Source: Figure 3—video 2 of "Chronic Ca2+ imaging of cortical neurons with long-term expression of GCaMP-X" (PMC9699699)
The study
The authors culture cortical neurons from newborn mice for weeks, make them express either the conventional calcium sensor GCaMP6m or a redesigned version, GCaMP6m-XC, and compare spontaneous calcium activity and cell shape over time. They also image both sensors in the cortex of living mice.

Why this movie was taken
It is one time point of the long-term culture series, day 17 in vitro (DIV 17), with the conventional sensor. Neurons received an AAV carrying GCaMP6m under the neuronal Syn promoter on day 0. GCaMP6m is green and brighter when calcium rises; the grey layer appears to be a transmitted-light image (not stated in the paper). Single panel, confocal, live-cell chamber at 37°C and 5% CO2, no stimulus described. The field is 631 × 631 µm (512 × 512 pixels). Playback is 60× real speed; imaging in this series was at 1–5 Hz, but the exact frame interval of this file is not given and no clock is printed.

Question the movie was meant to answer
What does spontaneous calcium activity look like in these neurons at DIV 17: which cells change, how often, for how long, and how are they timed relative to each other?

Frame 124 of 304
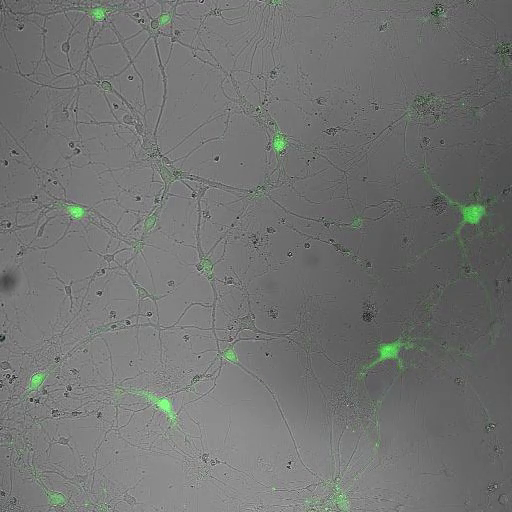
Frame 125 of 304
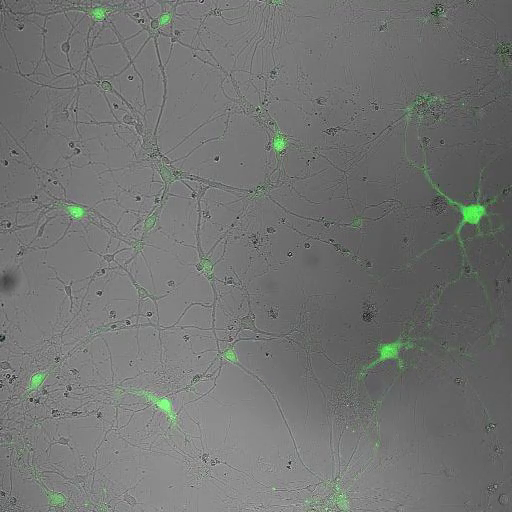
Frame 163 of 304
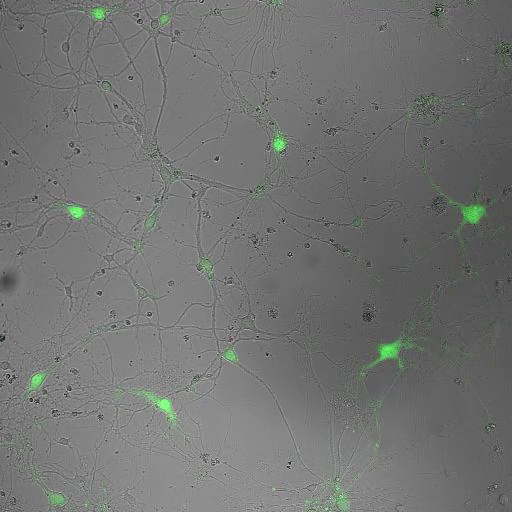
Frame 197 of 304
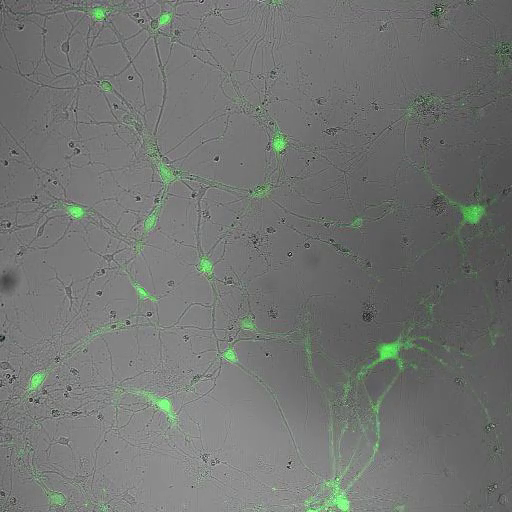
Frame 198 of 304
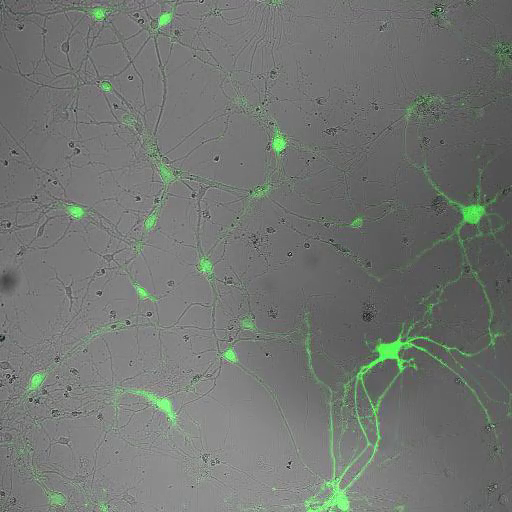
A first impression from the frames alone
The small event and the full burst recruit the same four cells in the same order. In the small event, the looped-neurite cell rises at 123, the smaller upper-left neuron at 124, the right-edge neuron at 124-125 and the larger upper-left neuron at 126. In the full burst the same cells rise at about 196, 197, 198 and 199-200. The order and the spacing of about one frame both repeat, although the first event leaves most of the network silent. Established knowledge: cultured networks can repeat recruitment motifs. Inference: these cells may belong to a fixed pathway or share an unlabelled leader, so the burst may reuse a sequence that can also run alone. Two events and one-frame resolution leave chance a real possibility, and the larger upper-left soma was still elevated from its event near 177, which blurs its second onset.

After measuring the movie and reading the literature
Small event and burst share only partial order
Three of four cultured neurons lit up in the same order in a small event and in a later network-wide burst, but the first pair did not hold reliably and a third event broke the order, so a fixed pathway is not supported.

What the claim needs comes first. A reused sequence needs many events, faster imaging and stimulation of the supposed first cell; none is possible with this file. The tests that could be run went mostly against it. All four cells keep one order in both events in 12 of 32 onset settings, and a third event near frame 175 breaks the order of the last three in 16 of 16.

The small event itself is real. A small soma with a looped process brightens at 123, the smaller upper-left neuron at 124, the large right-hand neuron at 124–125 and the larger upper-left neuron at 126. In the burst, the last three follow that order in all 32 settings; over both events they do so in 28 of 32. The first pair does not hold: the looped cell leads in the burst in only 16 of 32, tying at first rise (195.8 and 195.9) and trailing at half-rise (197.2 against 196.7). The spacing changes too, from about half a frame to over one and a half between the second and third cells.

The four are also a selection. Two more sites join the small event. The branch site follows the looped cell there in 30 of 32 settings but leads it in the burst in 32 of 32. Of 15 possible groups of four among the six sites, a median of one keeps its order. Over all shared sites agreement is not significant (tau 0.20–0.44). The looped cell fires at 27, 72 and 168 without the full chain, and the other three fire near 175 without it.

Another movie shows what is ordinary. In the redesigned-sensor culture at day 28, order across fifteen bursts is above shuffle yet incomplete: random triplets keep their order 37–50% of the time against 17% by chance, and seven or eight different sites come first. A shared three-cell order is therefore unremarkable in such a network. That is analogy: it is a different culture. The day-28 GCaMP6m movie is too quiet to decide (five shared sites).

Seen: a partial order in two events. Inferred: cells tend to join early or late while the starter varies; chance with selection is close behind. Untested: the cause, including cell-to-cell differences in sensor rise speed. The source paper's passages and figures examined give rates, sizes, widths and mean correlation, not order. The nearest paper, PMC4815764, already reports partly shared sequences between burst classes. What is left as new is a single two-event instance.

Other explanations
1) Chance plus selection, ~36%. FOR: the four were picked after viewing; only a median 1 of 15 four-site subsets keeps order; tau not significant; chance is 1/24 for four cells, 1/6 for three; third event fails. AGAINST: order conservation is real in video 1.
2) Fixed four-cell pathway that can run alone, ~4%. FOR: three-cell order shared. AGAINST: 12 of 32 settings only, first pair unstable in burst, spacing changes, looped cell neither necessary nor sufficient, branch site swaps sides, event near 175 reversed.
3) Unlabelled shared leader, ~4%. FOR: many neurites are unlabelled. AGAINST: would predict stable latencies, not seen; otherwise untestable here.
4) Cell-specific calcium or sensor rise speed, making the same cells look late, ~4%. FOR: published rise times vary by seconds between cells for a related sensor (Fig 3 supplement 4C); onsets shift with threshold. AGAINST: low and high thresholds give the same three-cell order in most settings. Not tested separately.
5) Row-scan or compression artefact, ~2%. FOR: coarse colour blocks; first pair depends on threshold and correction. AGAINST: luminance and colour agree and first-to-last spread is 2.4–3.6 frames.

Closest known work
Nearest: PMC4815764 (opened, passages). 4096-electrode recordings of rat cortical cultures at ~3 weeks; classes of bursts share partly similar sub-population order. Same: partial order shared between event types. Differs: spikes at 7 kHz, many bursts, no separate small event, no GCaMP.
PMC5567348 (opened, passages): electrode rank order similar in spontaneous and evoked bursts, leaders early. Differs: stimulation, electrodes, large samples.
PMC3704672 (opened in full): activation order depends on which leader starts the burst; fits the swaps seen here.
Left as new: only one instance of a three-cell order shared by a small event and a burst under GCaMP6m, n = 2 events, and broken by a third. Searches 21, 28, 30 showed no closer match in titles and openings.

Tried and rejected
My earlier wording that the three-cell order holds at every threshold was wrong: it is 28 of 32, with failures at 10% and 8 SD. Rejected the lower-left cell (162,401) as the looped-neurite cell: it barely rises at 123. Tried all shared sites instead of the chosen four: no significant agreement. Tried events near 168 and 175 as replicates: at 168 the upper-left cells tie or reverse (half-rise 168.49 v 168.47); at 175 the three-cell order fails 16 of 16. Video 1 order without assumed row correction was stronger, not weaker. Colour-only rises at 30 and 279 did not stand out in luminance. Cannot be run here: stimulation of the looped cell, 20 Hz recording, many events in this field.

